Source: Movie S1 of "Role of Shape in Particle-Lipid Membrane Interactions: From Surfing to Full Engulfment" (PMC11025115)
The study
A cell-free model of particle uptake. The authors mix giant unilamellar vesicles (GUVs) made of DOPC lipid with micrometre-sized SU-8 polymer rods of different curvature, length and tip shape. A non-adsorbing polymer, polyacrylamide, is added as a depletant to create a tunable, nonspecific rod-membrane attraction. They vary this attraction and the membrane tension.

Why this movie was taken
It belongs to the part on high-tension vesicles. There are two panels side by side, each a separate recording of one vesicle and a flat-tipped rod. Images combine fluorescence and bright field: the membrane carries a small fraction of rhodamine-labelled lipid, while the rods are not fluorescent and are seen by bright field. Recorded at 4 frames per second and played at 10; the printed clock runs from 0.0 to 49.8 s. Scale bars 10 µm. The exact polyacrylamide concentration is not stated for this movie (0.25-0.75 wt% was used in this part).

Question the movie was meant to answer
How is each rod positioned and oriented relative to the vesicle membrane, and does this change over time?

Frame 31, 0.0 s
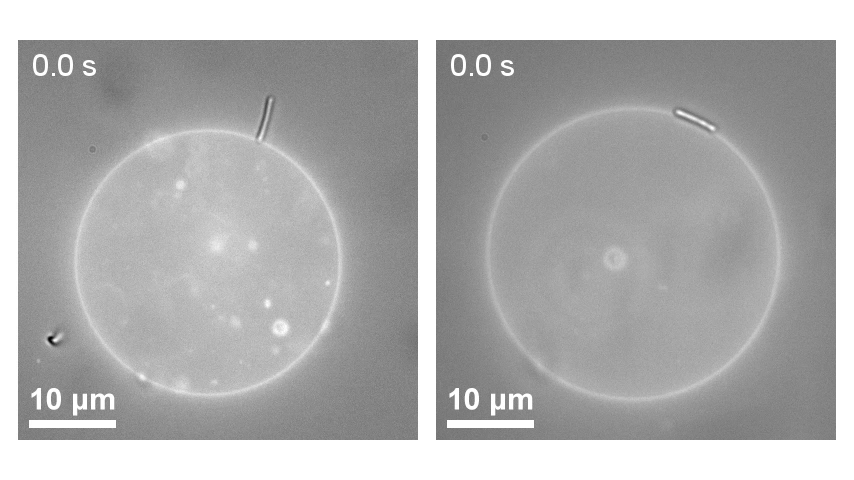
Each panel holds a cell-free mimic of particle uptake: a fluid DOPC bilayer closed into a giant vesicle, here about 30 µm across, and a rigid SU-8 rod about 5 µm long. Polyacrylamide coils cannot fit into the narrow gap between rod and bilayer, so their osmotic pressure pushes the two surfaces together. The energy gained grows with contact area. Extending contact around a curved surface means bending the bilayer, and deep wrapping also draws membrane area against tension. No receptors or cytoskeleton take part, so adhesion, bending and tension should decide how a rod sits.

At the start, both rods are already at the membrane, in two different poses. In one, the rod stands nearly perpendicular outside the vesicle and touches it by one end, so its flat tip is probably the adhesive face. In the other, the rod lies along the membrane, side-on. Both vesicles have smooth, circular outlines with no visible undulations or inward pocket at the rod, as expected for taut membranes. A thin wrap along the side-on rod could be too fine to see. The smaller lipid bodies seen within the vesicle outlines are probably leftovers of vesicle formation. A single frame cannot show whether either pose is stable, or whether the upright rod will tip over.

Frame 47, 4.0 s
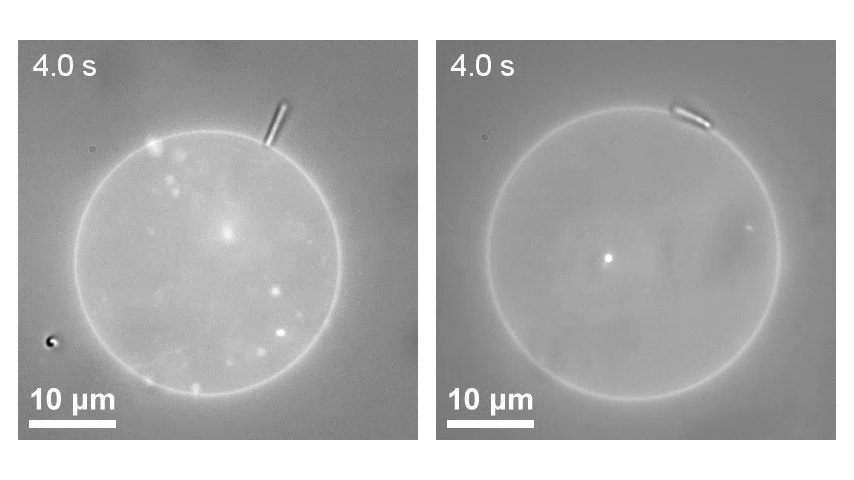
Both adhesive states persist over these four seconds: the upright rod stays attached by its end and the other stays side-on, so neither switches pose. The upright rod's foot slides about 1 µm along the membrane, in two bursts split evenly between the halves of the interval. The rod turns as it goes, staying within about 10° of the local membrane normal. A point contact would let it swivel freely, so this supports flat-tip adhesion: tipping would probably peel part of the face off the bilayer before the side gained contact, creating an energy barrier. The shaft is gently arced until about 2 s and looks straight by 3 s. A rigid, curved rod spinning about its long axis would look like this.

The sliding suggests that depletion attraction holds the surfaces together without pinning them laterally. Thermal diffusion in or over the fluid bilayer is a likely cause, though one short track cannot exclude flow. The side-on rod also shifts slightly, and its brief tapering near 3 s is probably a tilt out of focus. Both vesicle outlines remain circular, with no resolvable wrapping. Four seconds cannot establish which pose has lower energy.

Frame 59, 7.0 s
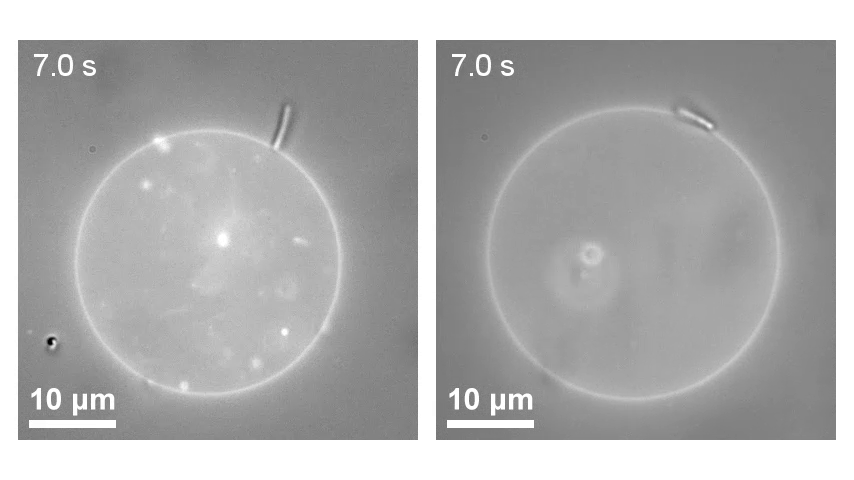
Neither adhesive state changes, and the end-attached rod shows its bend again while it travels. Its foot slides nearly another micrometre along the membrane, continuing in the same direction, and from about 5 s the gentle arc seen at the start returns. Micrometre-thick SU-8 is far too stiff for thermal forces to bend, so an arc that fades and comes back probably belongs to a curved rod turning about its long axis; defocus from an out-of-plane tilt could add to this. Such a spin would keep the flat tip fully in contact with the fluid bilayer and so cost no depletion energy.

The outer part of the rod now leans roughly 15° from the local normal while its foot stays closer to perpendicular. That is more likely the curve than a start of tipping, since the lean does not progress toward side contact. The side-on rod moves about half a micrometre along the contour and stays tangential. Both vesicles remain round, with no resolvable wrapping.

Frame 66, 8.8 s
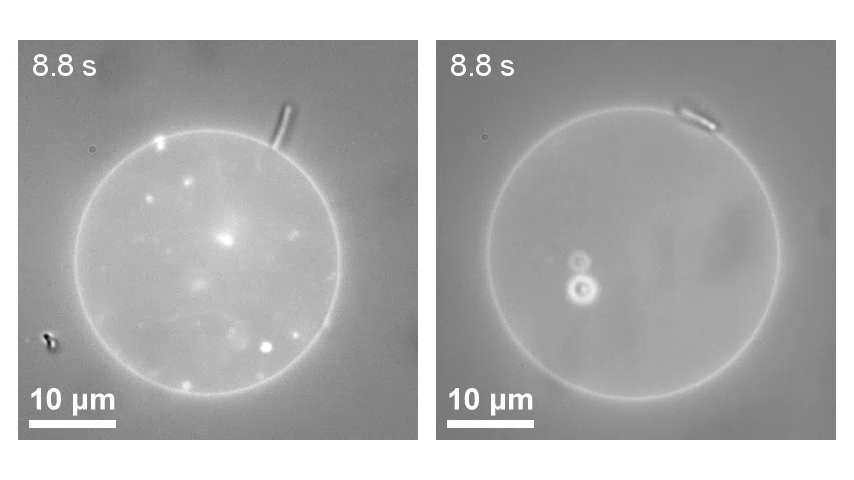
Both adhesive states hold, and the end-attached rod stops its net travel: its foot stays within a fraction of a micrometre of where it was, after sliding in one direction in the earlier intervals. A steady flow should have kept carrying it, so the pause fits random diffusion better, though it is too short to settle the matter.

The same rod still looks gently arced up to about 8.5 s and straighter at 8.8 s, leaning slightly less from the local normal. That favours a rigid, curved rod turning about its long axis over progressive tipping, though one frame of straightening could also be a change in focus.

The side-on rod stays tangential, and any shift is close to the frame-to-frame jitter. In that vesicle, two small lipid bodies move and swap focus while staying side by side, so they are probably linked vesicles moving in depth, not a response to the rod. Neither vesicle's membrane visibly deforms.

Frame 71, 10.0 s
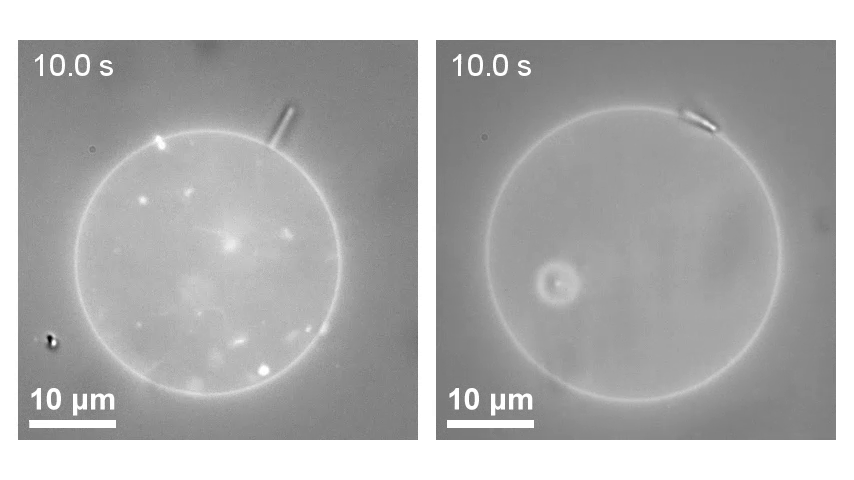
The end-attached rod now stands straight along the local membrane normal: the outward lean of roughly 10° has gone, and its gentle arc fades by about 9.8 s. A rod tipping over would have kept leaning toward side contact, so this return strengthens the case for end-on adhesion as at least a metastable pose. Most simply, a curved rod has spun about its long axis until its bend points along the line of sight, though a rocking motion restored by flat-tip adhesion could contribute. Its foot moves back only a fraction of a micrometre, so there is still no sustained drift.

The side-on rod nearly loses contrast at 9.2-9.5 s, then reappears in the same tangential position. This is best read as refocusing, not as a response of the rod: the whole vesicle outline shrinks and then grows by about 0.2 µm at the same moment, as it does when the focal plane moves through a sphere. The linked lipid bodies pass through focus together at 9.2 s for the same reason, and the smaller is no longer distinguishable by 10.0 s, which need not mean they separated or fused. The membrane shows no pocket, and both vesicles remain round.

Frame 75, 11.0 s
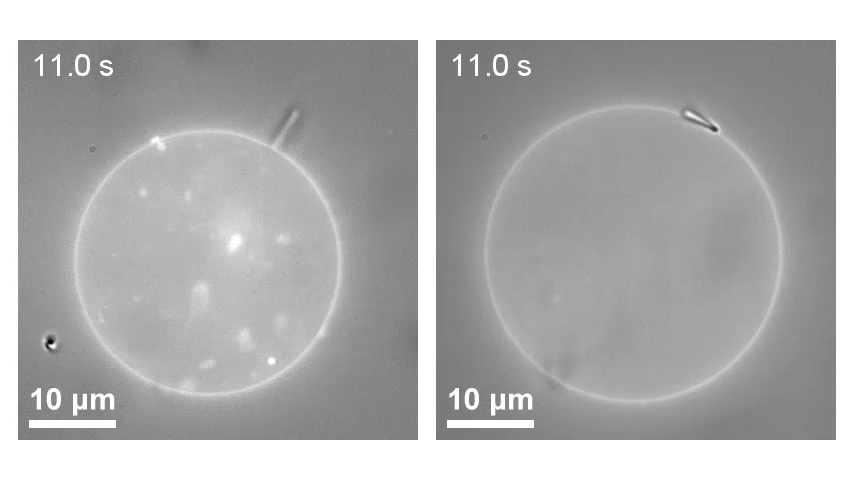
Both adhesive states hold, and the side-on rod's two ends now lie at different depths. It becomes wedge-shaped from about 10.5 s, and by 11.0 s its narrow end is dark while the other stays bright. The focal plane is still moving until about 10.8 s, judged by the growing vesicle outline, so refocusing may partly reveal a tilt that was already there. Its position and tangential direction barely change, and little apparent length is lost, so the tilt must be modest. On a nearly spherical vesicle, all tangential directions are equivalent. The rod can therefore yaw about the local membrane normal while keeping its flank attached, though one end lifting slightly would look similar.

The end-attached rod remains along the local normal, and its foot shifts only a few tenths of a micrometre, which strengthens the case for a metastable upright pose held by the flat tip.

The lipid body in the side-on rod's vesicle broadens and nearly vanishes as the focal plane moves, so it was probably left out of focus rather than burst. Neither outline dents.

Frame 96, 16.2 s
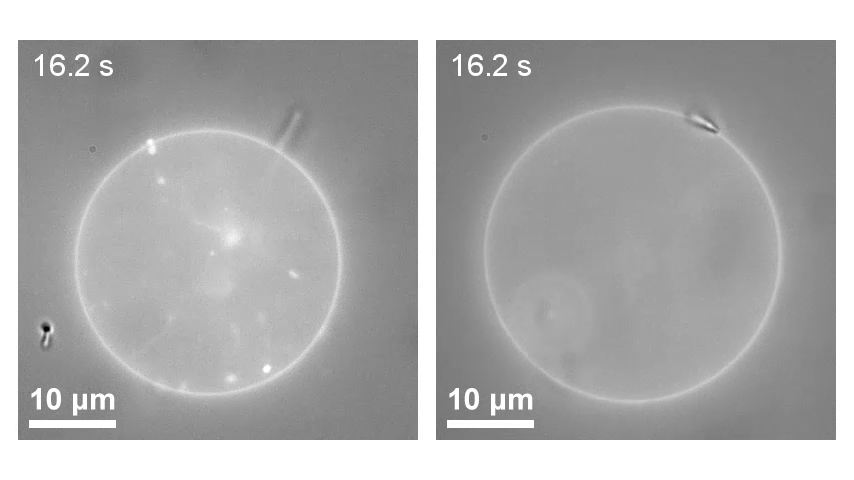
Both rods keep their adhesive states through another five seconds. The end-attached rod stays near the local normal while its foot shifts only about half a micrometre, and its outline softens by 16.2 s, probably from a slight tilt in depth. A particle outside this vesicle, compact at first, looks elongated by 16.2 s; it is probably an unbound rod tumbling from end-on. If so, the bound rod's steadier angle reflects restraint by its adhering flat tip.

The side-on rod stays tangential but keeps changing contrast along its length, and looks shorter around 14.5 s. This fits continued out-of-plane turning with its flank attached, although partial lifting remains possible.

Faint, flexible threads lie near the bright lipid body in the end-attached rod's vesicle. They are dimly visible from the start of the interval and clearest near 13.5 s and 15.5-16.2 s, so they are probably membrane tubes drifting through focus rather than forming, and none visibly connects to the rod. The broad ring in the other vesicle is probably a defocused lipid body. Both outlines stay round and undented.

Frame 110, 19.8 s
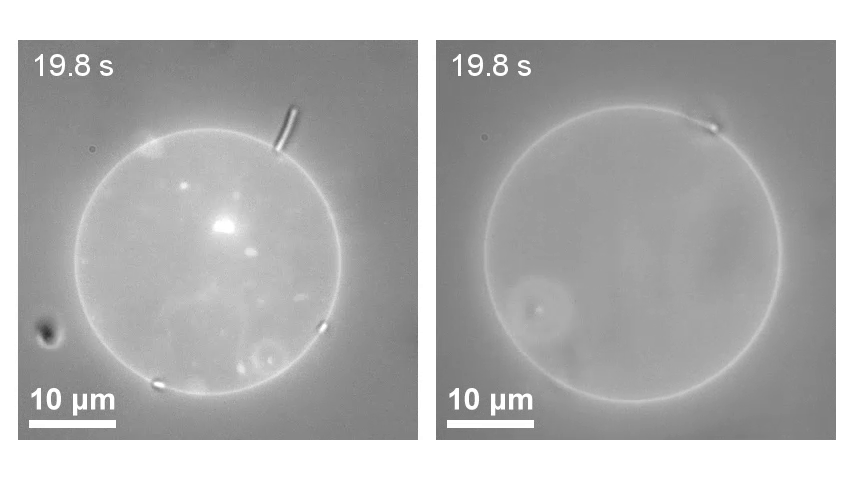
The side-on rod keeps its flank on the membrane but probably turns further into depth. Between 17.5 and 18.0 s it shrinks from a wedge to a compact end with a faint tail along the contour, and it stays that way to 19.8 s. Because nothing projects outward from the vesicle, this fits yaw about the local normal, bringing the rod closer to the line of sight, better than a switch to end-on attachment. Loss of focus could exaggerate the shortening.

The end-attached rod stays upright, its foot moving less than half a micrometre. It sharpens between 18.5 and 19.2 s, just as the unbound particle and a lipid body near the upper membrane blur, so the focal plane probably shifted. That weakens my earlier reading of its softness at 16.2 s as tilt. Its gentle arc returns, supporting a rigid curved rod turning about its axis.

Two small bodies, probably lipid or particles, sharpen on the lower membrane. Neither vesicle dents.

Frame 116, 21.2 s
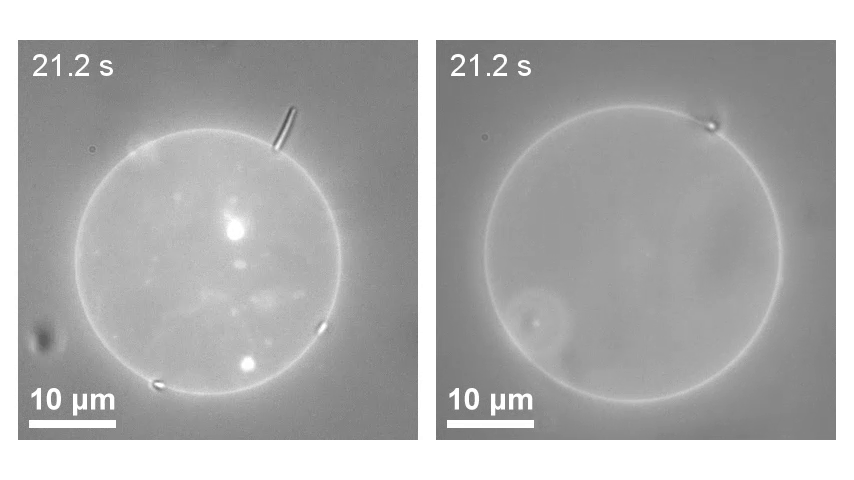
Neither adhesive state changes, and the end-attached rod is especially steady. It keeps its lean and gentle arc, and its foot stays within a few tenths of a micrometre, so the flat tip probably still holds it upright. The unbound particle outside this vesicle is now blurred, but it blurred as the focal plane shifted and that shift ended only near 20 s. Its blur therefore does not show that it moves more freely in depth than the bound rod.

The side-on rod remains a compact end with a faint tail along the contour, so its turned pose persists. A weak, blurred shadow just outside the membrane weakens my earlier argument that nothing projects outward: yaw with the flank attached remains likely, but one end could be partly lifted.

In the end-attached rod's vesicle, a lipid body shrinks from a broad ring to a bright spot by 21.2 s. It is probably moving into focus rather than collapsing, which supports reading the other vesicle's ring as a defocused body. Both membranes remain round and undented.

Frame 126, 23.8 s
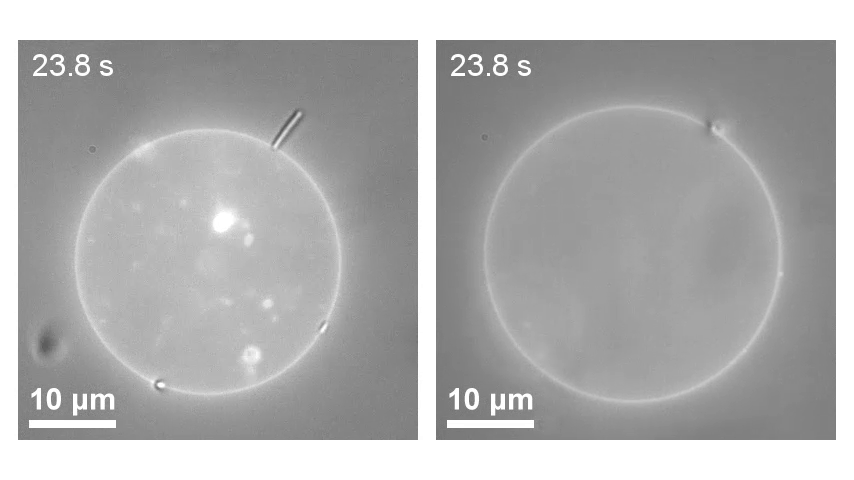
The end-attached rod swings across the local membrane normal while its foot stays within a few tenths of a micrometre. It leans nearly 10° to one side at 21.2 s, lies close to the normal by 22.0 s, and leans a similar amount to the other side by 23.8 s, now looking nearly straight. Rotation of a curved rod about its long axis could cause much of this, but true rocking is also likely. The flat-tip contact therefore probably limits tilt rather than locking the angle, and the rod does not tip over.

The side-on rod stays at the same place on the membrane but remains strongly foreshortened. By 23.8 s its compact end has become a dark spot on the contour with a bright, blurred patch just outside. It probably turned or tilted further in depth; whether its whole flank is still attached is unclear.

The lipid body that had become a bright spot returns to a ring, then sharpens again, confirming movement through focus rather than collapse. Both vesicles stay round and undented.

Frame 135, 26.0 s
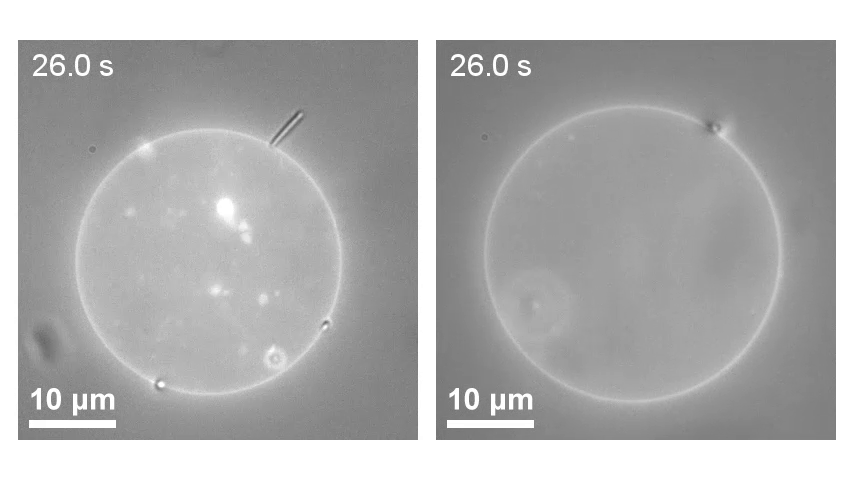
The end-attached rod rocks about a point partway up its shaft, and its flat tip slips over the bilayer as it does so. It returns close to the local membrane normal at 25.0 s, then leans roughly 15° by 26.0 s, toward the same side as at 23.8 s. As the outer end tips one way, the foot slips the other way by 0.2-0.3 µm within a quarter of a second, while the middle of the rod moves least. A pinned foot would instead be the stillest part. The tip is therefore held against the fluid membrane but is free to slide, and the shaft looks nearly straight, so true tilting explains this swing better than spin of a curved rod. Lost depletion contact probably pulls the tilted tip flat again, though polymer may soften this limit by filling the opened edge only gradually. The rod never falls to side contact.

The unbound particle outside that vesicle stays blurred but elongates and changes angle, supporting a freely tumbling rod.

The other rod remains a compact spot on the membrane at the same site, with fluctuating contrast. It stays bound, probably steeply turned in depth, but flank contact cannot be confirmed. A broad lipid ring reappears inside its vesicle, most likely a body returning toward focus. Neither membrane dents.

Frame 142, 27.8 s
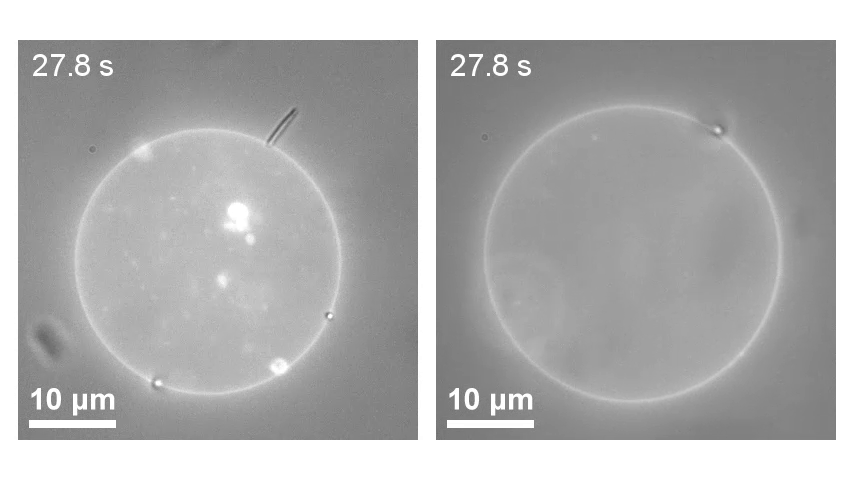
The end-attached rod relaxes part of its tilt while its tip stays on the membrane. Its lean falls from about 15° at 26.0 s to roughly 10°, toward the same side, while the foot shifts about 0.3 µm. That shift continues a slow return toward where the rod began, of about 1 µm since 20 s, so the early outward slide has partly reversed, as diffusion would allow. The gentle arc also returns from 26.5 s, but it now bows toward the opposite side from the arc seen up to about 21 s, after looking straight in between. A rigid curved rod that has spun about half a turn would do this, so spin probably accounts for part of the change in lean. Nothing brings the rod's flank to the bilayer.

A small body on the lower flank of the same vesicle slides about 1 µm along the membrane toward the rod, while its neighbour on the lower membrane barely moves. Such unequal motion argues against whole-vesicle rotation and supports independent diffusion, if both bodies are membrane-bound.

The other rod remains a compact spot, shifting at most about half a micrometre along the contour. Its centre changes from dark to bright, so it probably moved slightly in depth or tilt; flank contact remains unresolved. Neither membrane shows a pocket.

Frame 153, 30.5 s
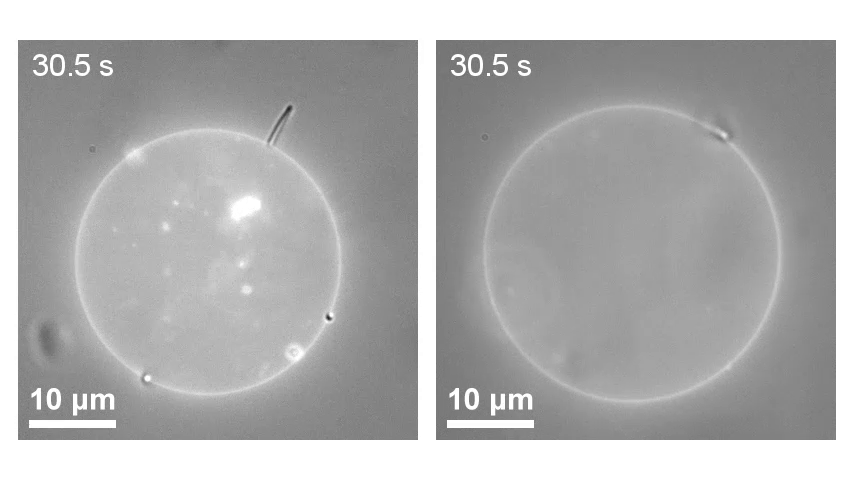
The end-attached rod keeps rocking, and this interval shows how fast it does so. Its lean falls from about 10° to nearly along the local normal by around 29 s, returns to more than 10° at 30.0 s, then nearly vanishes again by 30.5 s. Within the quarter second to 30.0 s the foot slips about 0.3 µm against the lean and then slips back, while the outer end hardly moves, so the net shift of the foot is only about 0.1 µm. Such quick reversals fit thermal rocking of a rod whose flat tip adheres but slides freely. The gentle arc also comes and goes, so spin about the long axis probably contributes to the apparent lean.

The other rod moves nearly 1 µm along the membrane, mostly by 28.2 s, and regains a short bright tail along the contour, so it has probably turned partly back toward the image plane. That favours flank contact, but a shadow just outside the membrane leaves partial lifting possible.

In the end-attached rod's vesicle, the body on the lower membrane now slides about 1.3 µm while the one on the lower flank stays put. This reversal of roles further supports independent diffusion. Neither vesicle dents.

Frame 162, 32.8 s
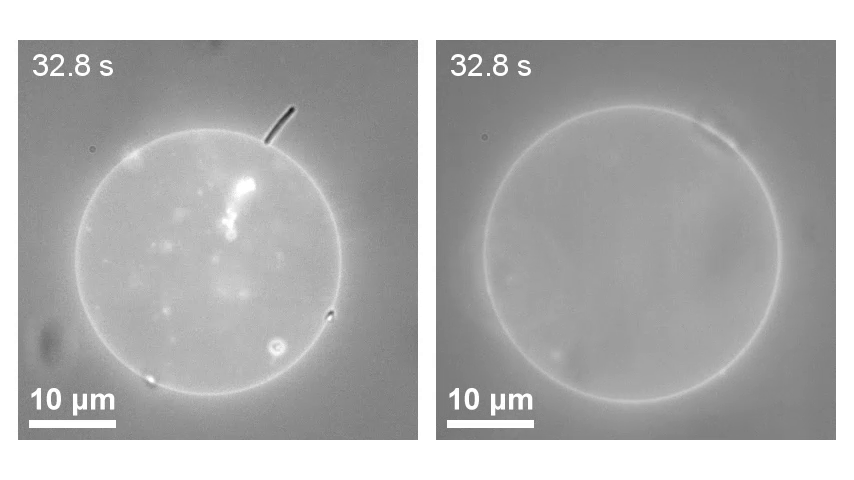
The side-on rod turns back into the image plane, showing that its foreshortened pose was reversible. From 31.0 s its compact end lengthens along the contour, and by 32.8 s the rod again spans about 5 µm, tangential to the bilayer. The shadow outside the membrane has faded, which strengthens the case for slow yaw about the local normal with the flank attached, although partial lifting in the meantime remains possible. Its dark edge now runs along or just inside the contour. That could be a focus fringe, and with no visible indentation it is not evidence of deep wrapping.

The end-attached rod again leans roughly 10° from the local normal by 32.8 s, its foot shifting about 0.4 µm and its arc showing near 32.5 s. Flat-tip adhesion therefore still probably permits rocking and spin without side contact.

The bright lipid body inside that vesicle extends into a beaded chain about 6-7 µm long, probably a clump rotating into view rather than growing.

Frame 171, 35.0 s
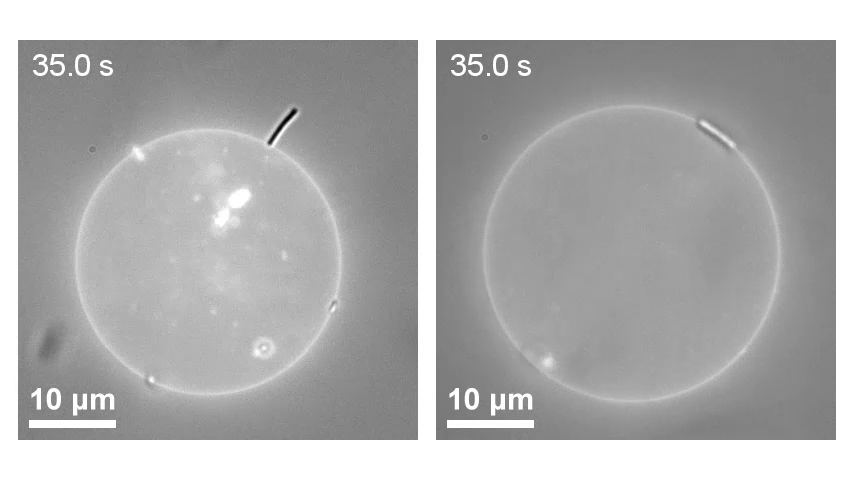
The side-on rod keeps its full 5 µm length along the membrane and is now seen sharply, tangential to the bilayer. It stays a faint full-length band until 34.5 s and sharpens within half a second, while a lipid body near the opposite membrane of the same vesicle brightens in the same frames. Two unconnected structures changing together point to a focus adjustment; the rod had already turned back. The shadow outside is gone, which makes flank contact the best reading. The rod's axis now sits about 0.1 µm from the contour, whereas in its first, full-length side-on view it sat about 0.4 µm outside, the distance expected for simple contact of a rod about 1 µm thick. A slightly deeper wrap could draw it inward, but so could a position a few micrometres above or below the vesicle's equator, or focus fringes. The adjacent bilayer stays undented.

The end-attached rod still leans about 10°, and its foot shifts about 0.4 µm. Its arc strengthens: the base stays near the local normal while the outer part leans about 15°, supporting intrinsic curvature above a flush flat tip. The beaded lipid chain shortens to a compact clump, supporting rotation.

